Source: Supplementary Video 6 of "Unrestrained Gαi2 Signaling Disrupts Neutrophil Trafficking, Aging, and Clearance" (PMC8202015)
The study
The authors ask how RGS proteins, which normally shorten signalling by the G-protein subunit Gαi2 downstream of chemoattractant receptors, shape mouse neutrophil behaviour. They use a Gαi2 mutation, G184S, that blocks RGS binding. Irradiated mice were reconstituted with wild-type (WT) or G184S bone marrow.

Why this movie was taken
It is part of the tests of directed migration in vivo, using a sterile laser injury in the inguinal lymph node of living, anaesthetised mice. Left panel: WT; right panel: G184S; both labelled "+ Laser damage". Green: neutrophils (injected anti-Gr-1 antibody, which labels those inside vessels better than those resident in the node). Magenta: blood vessel endothelium (anti-CD31). White spot: the laser damage site. Confocal intravital imaging of z-stacks, usually taken every 20-40 s; the exact interval for this movie is not given. Printed clocks run from 0 to about 1 h in both panels. Scale bars differ: 70 µm left, 60 µm right.

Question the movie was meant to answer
How do WT and G184S neutrophils, in vessels and in tissue, behave over time in relation to the damage site?

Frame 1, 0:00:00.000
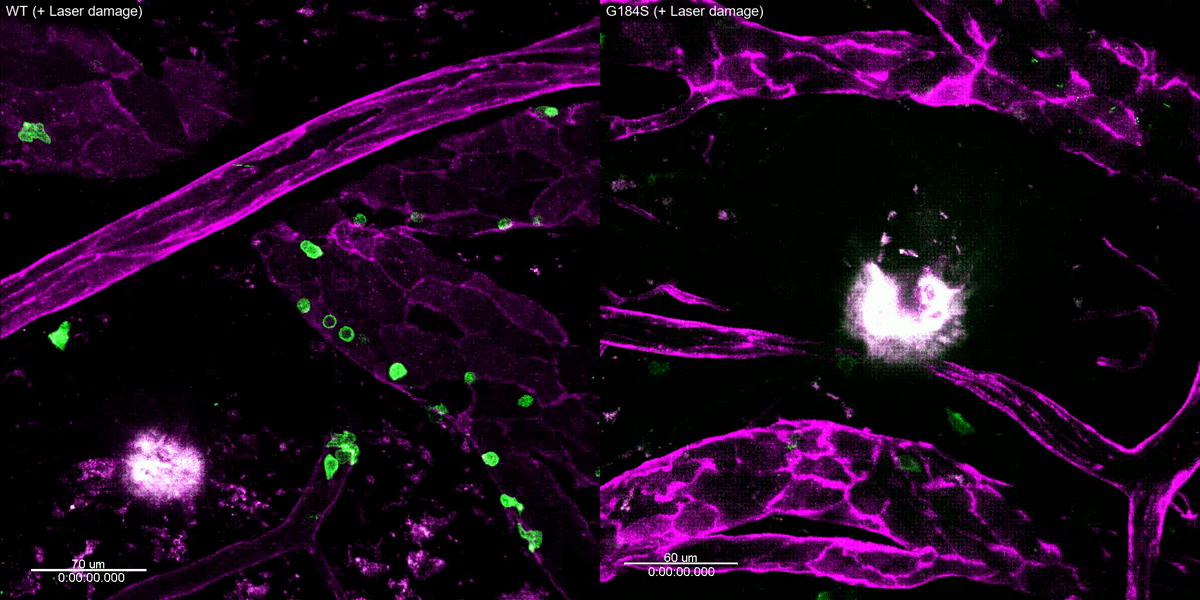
In the living lymph node, neutrophils patrol the blood, roll and arrest on venule walls, then cross the endothelium and crawl toward injured tissue. Dying cells release attractants, and the first neutrophils to arrive typically add more, such as LTB4. The receptors signal largely through Gαi2, and RGS proteins switch it off by speeding GTP hydrolysis. G184S Gαi2 escapes that brake, so the movie asks whether prolonged signalling helps or spoils adhesion, exit and steering toward the burn.

At clock zero, both nodes carry a fresh lesion, and no neutrophil swarm surrounds either one. In WT, anti-CD31 outlines a vessel of long, parallel endothelial cells, probably an arteriole, and a broad, venule-like vessel of flatter, wider cells. Many Gr-1-labelled cells lie in or against the broad vessel; several are round, some ringed by surface antibody, as expected before polarization, while others are already elongated. A few have gathered at the end of the small vessel nearest the lesion, and an isolated cell seems to be in tissue.

The G184S node shows only a few faint cells, one near the lesion. Its burn abuts a slender vessel whose CD31 outline is interrupted there, so injury and starting supply are not matched. Weak antibody access could also hide tissue neutrophils.

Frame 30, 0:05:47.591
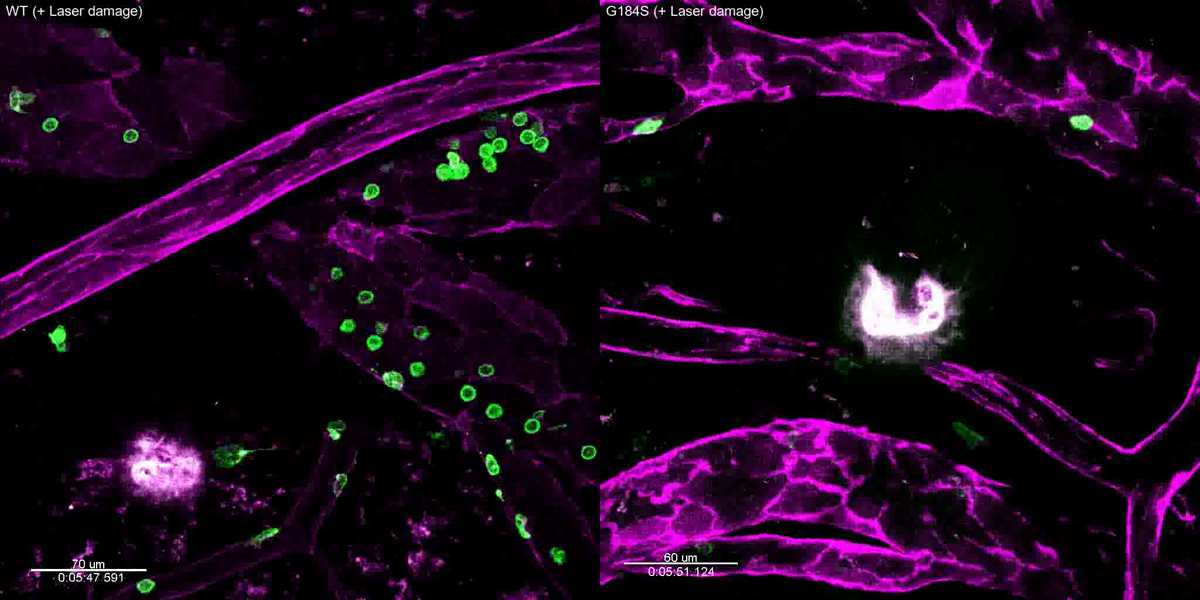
The WT node has launched its first scout. From about 2:45 one of the neutrophils bunched at the end of the small vessel spreads past the CD31 outline; by 4 minutes it is free in tissue and crawls steadily toward the burn, covering some 50 µm in 3 minutes. At 5:47 its front is only a few micrometres short of the lesion's glow. Its thin tail trails back toward the vessel, as expected of a polarized cell steering up an attractant gradient, probably Gαi2-driven. Its neighbours stay at the vessel end, and another cell stretches along the vessel's lower arm. An irregular cell at the tissue's far side barely moves, so the response is selective.

In the broad WT vessel, round cells come and go between frames, which fits rolling in flow; only a few, such as one at the wall, stay arrested. Evenly spaced rows may be one roller caught in successive z-slices, so counts there, including my earlier one, may be inflated.

In G184S, two bright cells now lie in the upper vessel, while the faint tissue cells hardly shift and none newly reaches the burn. With so few cells, that is not yet a defect.

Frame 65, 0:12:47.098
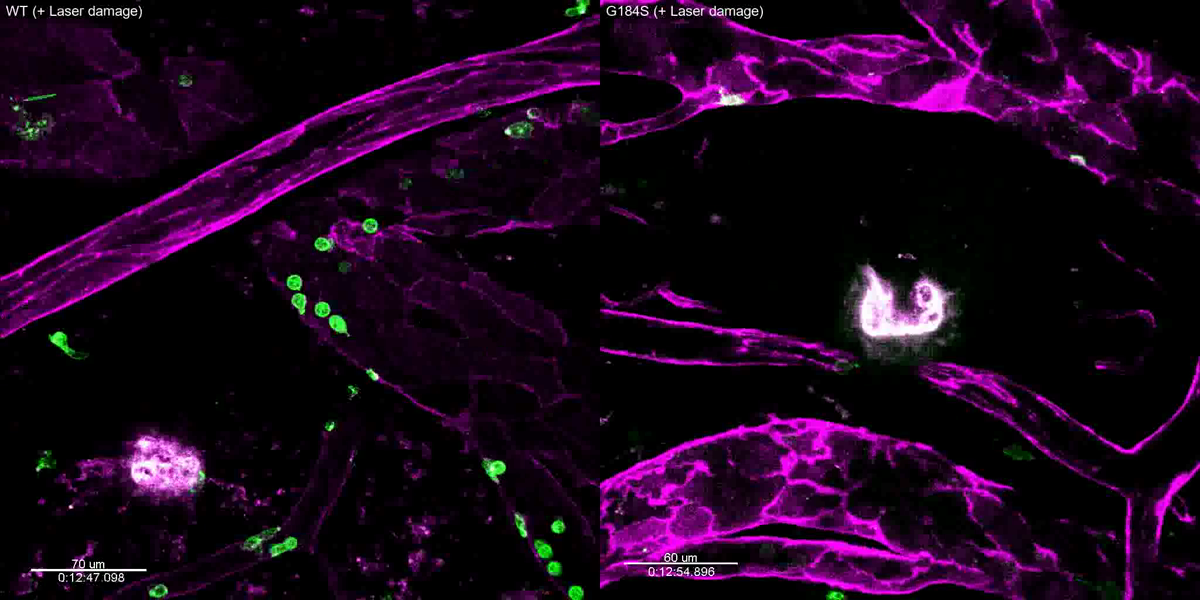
The WT scout has reached the wound and stopped there: it touches the lesion's edge at about 7 minutes, rounds up against it and stays, its signal shrinking, which fits a neutrophil burrowing into or engaging debris. No swarm follows, but a second cell enters the tissue on the opposite side after about 10 minutes and advances toward the burn. The irregular tissue cell extends a tail but hardly moves.

In the broad WT vessel, most round cells vanish and are replaced, supporting transit through flow. One neutrophil instead holds the wall facing the lesion, creeps about 10 µm along it and then flattens to a small bright remnant. The fragments just outside were there before it flattened, so they probably belong to another, dimmer tissue cell; this could be the start of an exit, or only a thinly spread body.

In G184S, one neutrophil creeps to and fro along the upper vessel, flattened but not seen to exit. A faint tissue cell drifts roughly 30 µm away from the burn, so it is motile but not homing; one cell cannot establish a steering defect.

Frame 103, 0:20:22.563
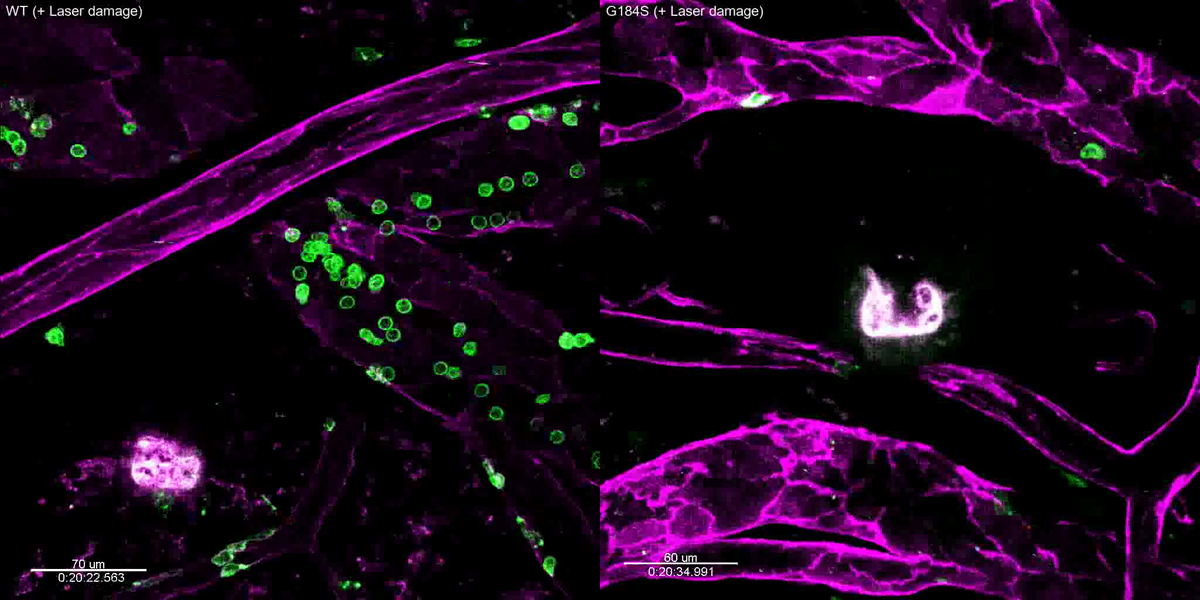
The WT response is now mainly in the blood: rolling neutrophils surge through the broad vessel, but few commit to leaving it. Round cells flood it by about 14 minutes, thin out, then reach their highest density at 19-20 minutes. Chains of overlapping rings reinforce that one roller can be recorded several times, so the rise probably overstates recruitment. It could reflect endothelial activation, but also changing blood flow.

A few WT neutrophils hold on throughout: one in the lower branch stays attached and elongates along the wall, and three or four flattened cells now line the lower arm of the small vessel. The wall cell that had thinned fills out again inside the CD31 outline and crawls another 12 µm or so along it, so it did not exit. In tissue, the scout fades at the burn and the second cell dims as it rounds the lesion's far side. Another faint neutrophil, first seen beside the small vessel near 17 minutes, crosses to the burn and reaches its lower edge by about 19 minutes. Arrivals are single; there is still no swarm.

In G184S, bright cells pass transiently through the upper vessel, while one flattened neutrophil remains near its wall site. The faint tissue cell drifts another 30 µm or so away from the burn, which still draws no visible arrivals.

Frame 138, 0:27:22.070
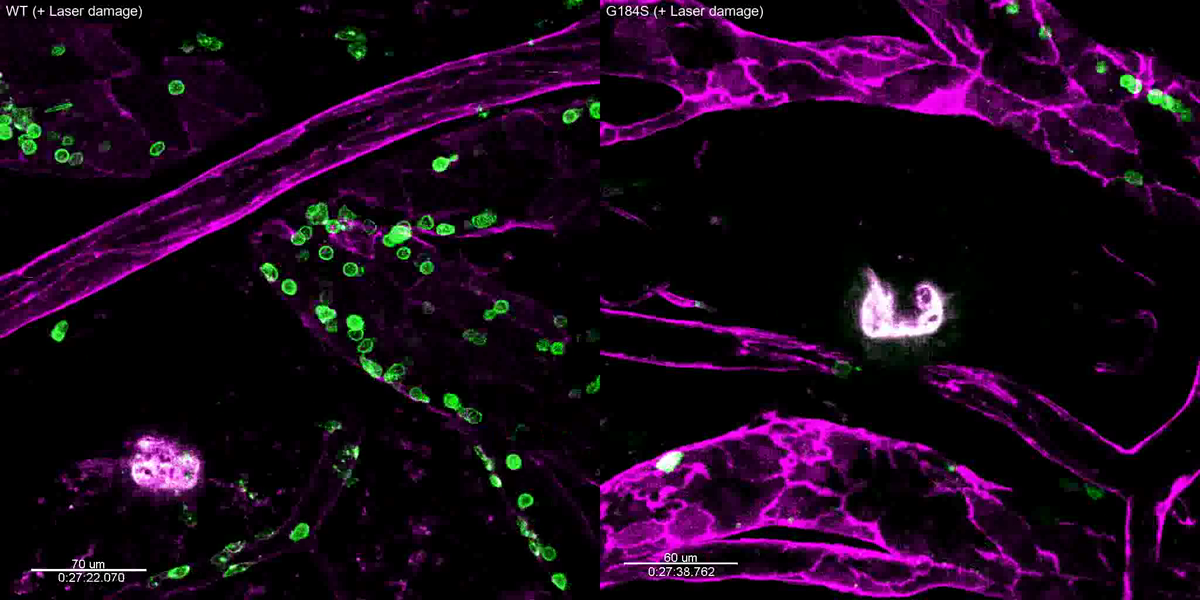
WT neutrophils keep coming to the burn one at a time. One leaves the area of the small vessel's branch point at about 20:30, covers some 45 µm almost straight at about 18 µm/min, touches the burn's edge by 23 minutes and fades there over the next 90 seconds, as the scout did. By 27 minutes another faint cell is 30 µm away on the same side. Loss of signal on contact fits cells working into debris and shedding or hiding their surface antibody. No swarm forms.

In the broad vessel, rollers pass in waves: it thins markedly by 23-24 minutes, then refills, so delivery fluctuates, although the labelled area is now about twice that of the first ten minutes. By 27 minutes cells line the lesion-facing wall, although evenly spaced profiles could be repeated views of rollers. Firmer evidence of adhesion is a neutrophil that lodges in the small vessel by about 26 minutes and stays.

G184S neutrophils do adhere and crawl. One, if I have tracked it correctly, travels some 120 µm along the upper vessel in about 6 minutes, while others pause for a minute or more in the lower vessel, where a row of round profiles near 23 minutes probably reflects rollers. Motility is therefore intact here; what remains unseen is exit and arrival at the burn.

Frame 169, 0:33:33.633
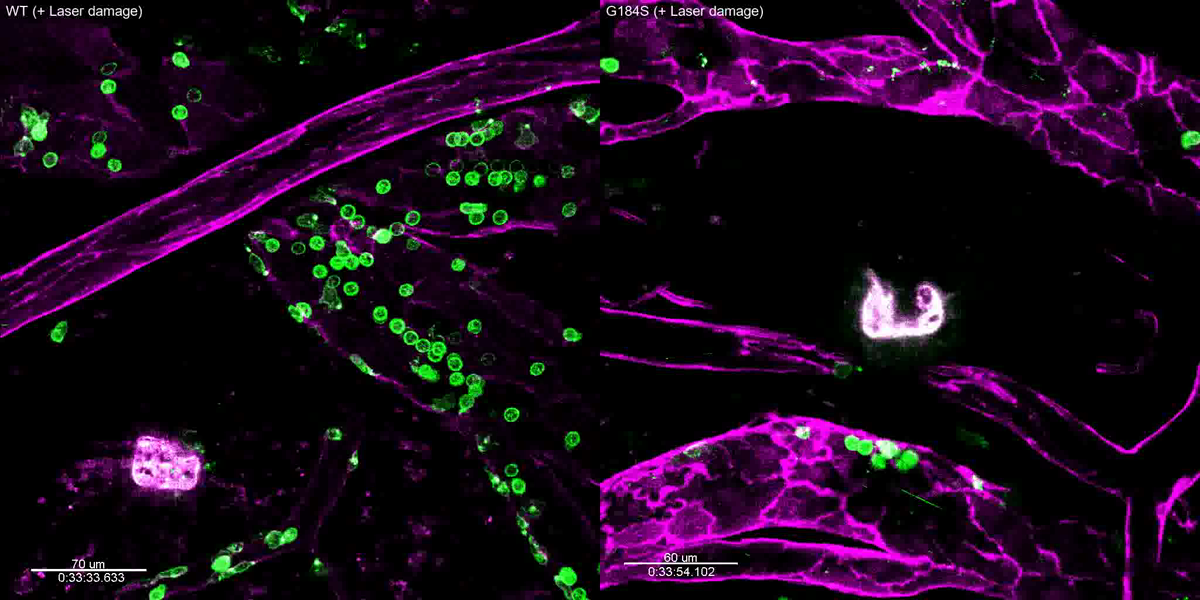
WT neutrophils keep separating into two populations: most only touch the vessel wall in passing, while a minority spread and crawl on it. The row I read as growing engagement at 27 minutes was mostly transient, since many of its cells are gone a minute later. Those remaining flatten into dim, irregular shapes, some with a bright spot at one end, probably Gr-1 antibody gathered at the trailing uropod. Round cells fluctuate at moderate numbers, then surge about threefold in the last image at 33:33; the repeated rings again overstate numbers. Elongated cells persist in the small vessel. The faint neutrophil seen 30 µm from the burn at 27 minutes closes in at about 8 µm/min and reaches its edge at 30-31 minutes, where labelled fragments remain. This is another single arrival, without a swarm.

In G184S, a neutrophil crawls steadily along the lesion-facing wall of the lower vessel, about 110 µm in 6 minutes, toward the stretch opposite the burn. Several round cells are beside it by 33:54. Adhesion and sustained crawling therefore work, but flow could set its direction, and I see no exit.

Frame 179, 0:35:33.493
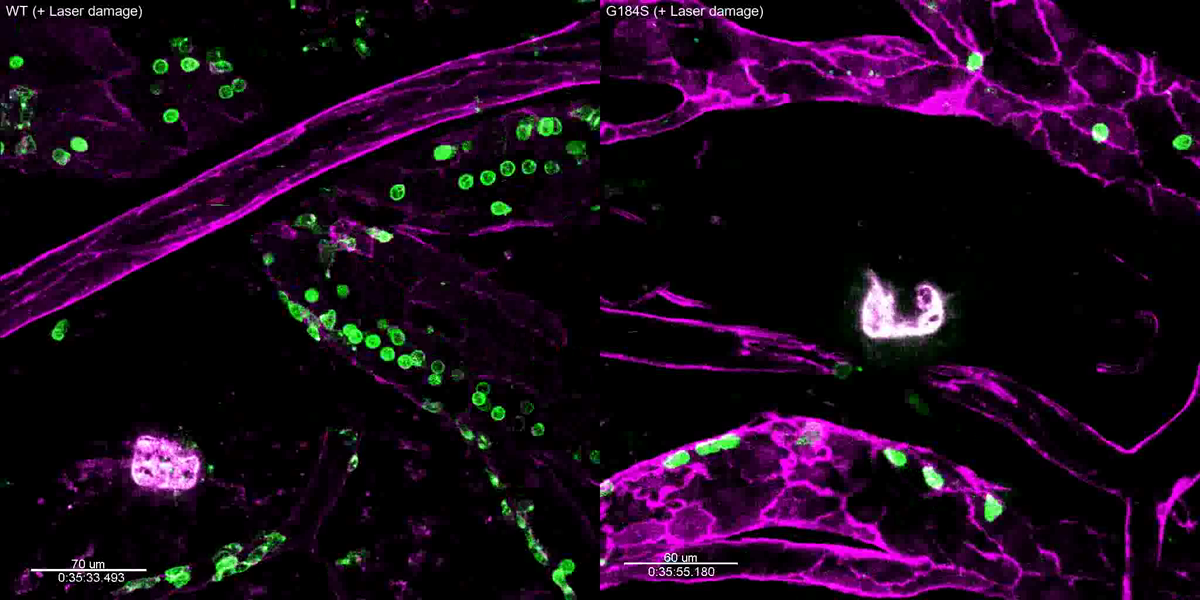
WT neutrophils show what separates rolling from commitment: within two minutes the broad vessel empties, refills, empties and fills again, while the adherent cells stay. Along the lesion-facing wall, about three flattened neutrophils now hold together where one or two did before. A round cell arrested at the vessel fork stretches at about 35 minutes, as integrin-anchored neutrophils do when they polarize. Nearby, a spread cell crawls some 20 µm with its bright spot trailing, supporting the uropod reading; it moves along the vessel, not toward the burn, where no swarm forms.

In G184S, most of the round profiles clustered at 33:54 vanish within 24 seconds, so they were largely rollers. Three remaining neutrophils crawl on along the wall in single file, up to about 14 µm/min, without visible exit, and others appear upstream. A faint tissue cell shifts roughly 30 µm toward the burn, mostly around 35 minutes. This is the first hint of approach here, weakening any idea that G184S cells cannot steer, though one dim cell could be wandering.

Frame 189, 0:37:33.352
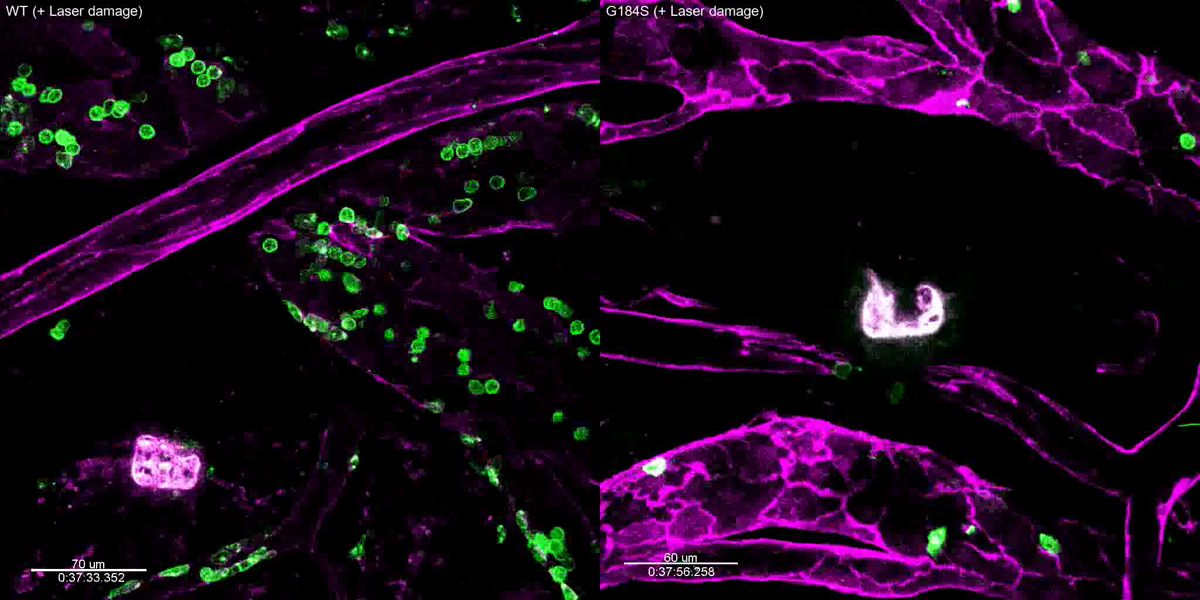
WT neutrophils again show that delivery and commitment run on different timescales. Rollers almost clear from the broad vessel by about 36.5 minutes, refill it within half a minute and crowd it by the end. The lull exposes the firmly held minority: a chain of three or four spread cells on the lesion-facing wall, a lone cell farther along it and the cluster at the fork, all almost stationary, as expected of strong integrin anchorage. None visibly exits. In tissue, a faint neutrophil comes into view by about 36:45 on the far side of the burn, some 60 µm away, and starts toward it.

In G184S, crawling continues at roughly 14-17 µm/min, but the single file breaks up. The leading cell continues along the vessel, the middle one turns about 30 µm inward from the lesion-facing wall, and the rear one stalls, then disappears, perhaps by detaching. Another crawls in from upstream. The inward turn suggests that flow alone does not set direction, but it also leads away from the burn. The faint tissue cell mostly slips sideways beneath the lesion, so its apparent approach has not become homing.

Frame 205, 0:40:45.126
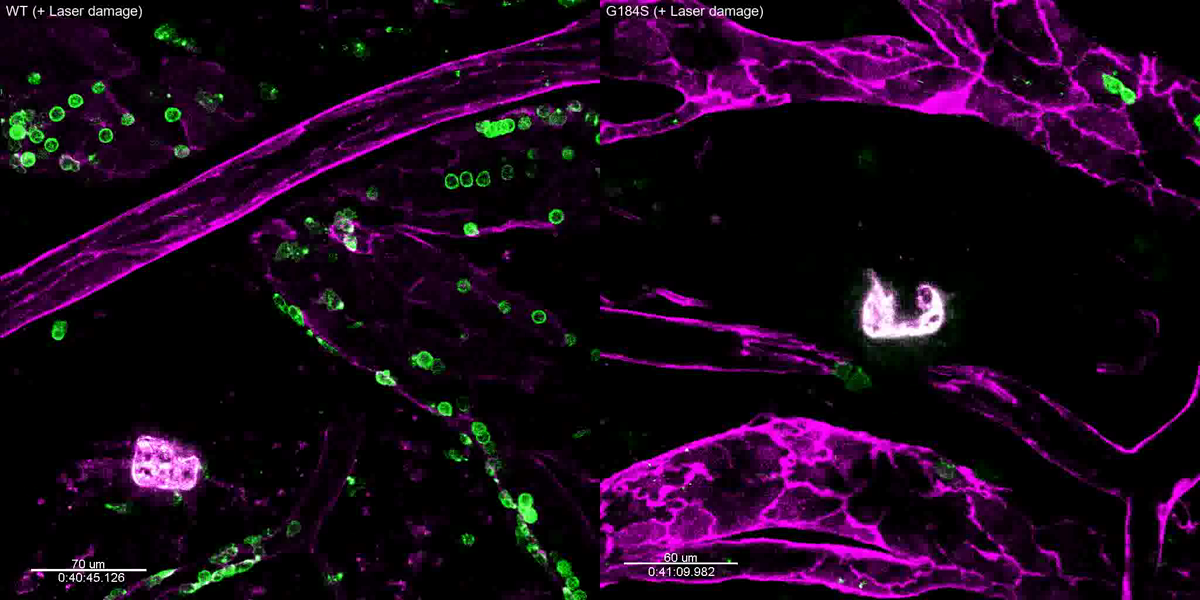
Neutrophils in both nodes now move through tissue, but toward different targets. In WT, the faint cell from the far side of the burn homes: it travels some 45 µm at about 14 µm/min and cuts its distance to the lesion from 55 to about 20 µm, sliding beneath its lower edge. In G184S, the faint neutrophil beneath the lesion travels about 20 µm in 3 minutes, at roughly 6-7 µm/min, until it touches another faint cell that has sat at the broken end of the slender vessel since the start. Its earlier sideways slip may therefore have been the start of this approach. That neighbour's LTB4 or the damaged endothelium could be drawing it; neither cell contacts the burn.

Meanwhile the G184S lower vessel loses its crawlers: two go by about 39.5 minutes, the third after advancing some 35 µm while dimming. Detachment, loss of focus or exit could each explain this.

WT neutrophils flood the broad vessel until about 40 minutes, then mostly clear within half a minute. One newcomer arrests on the lesion-facing wall by 39 minutes and holds there through the washout, alongside thinly flattened cells. No swarm has formed.

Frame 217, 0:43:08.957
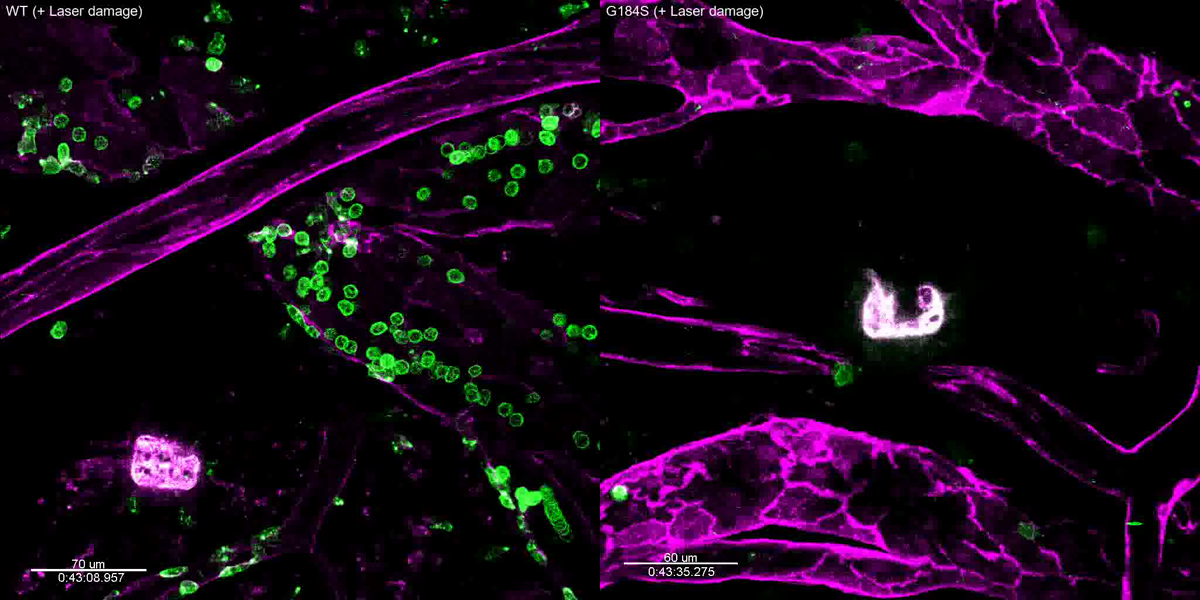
WT neutrophils now turn some passing traffic into attachment, and they do so mainly at the vessel fork. Rollers swell from about 41.5 minutes, thin at 42.3 and crowd the vessel again by 43. That lull strips most from the lumen, yet several round cells stay clustered at the fork beside the already spread ones. Slower or disturbed flow at a branch, or capture by attached neighbours, could favour this. The neutrophil that arrested on the lesion-facing wall at 39 minutes holds throughout, while another that seemed attached nearby disappears before 42 minutes. In tissue, the homing cell slows and settles beneath the burn, a little over 10 µm from its lower edge, so it has essentially arrived. I see no exit.

In G184S, a dim neutrophil crawls steadily within the lower vessel, about 50 µm in 2.4 minutes, away from the burn, as brighter cells come and go. It may be the third crawler I lost earlier, which would argue against exit. At the slender vessel's broken end, the touching pair now looks like one compact cell, probably through overlap. A few very faint bodies have appeared in the tissue toward the upper vessel, over 50 µm from the burn; none approaches it.

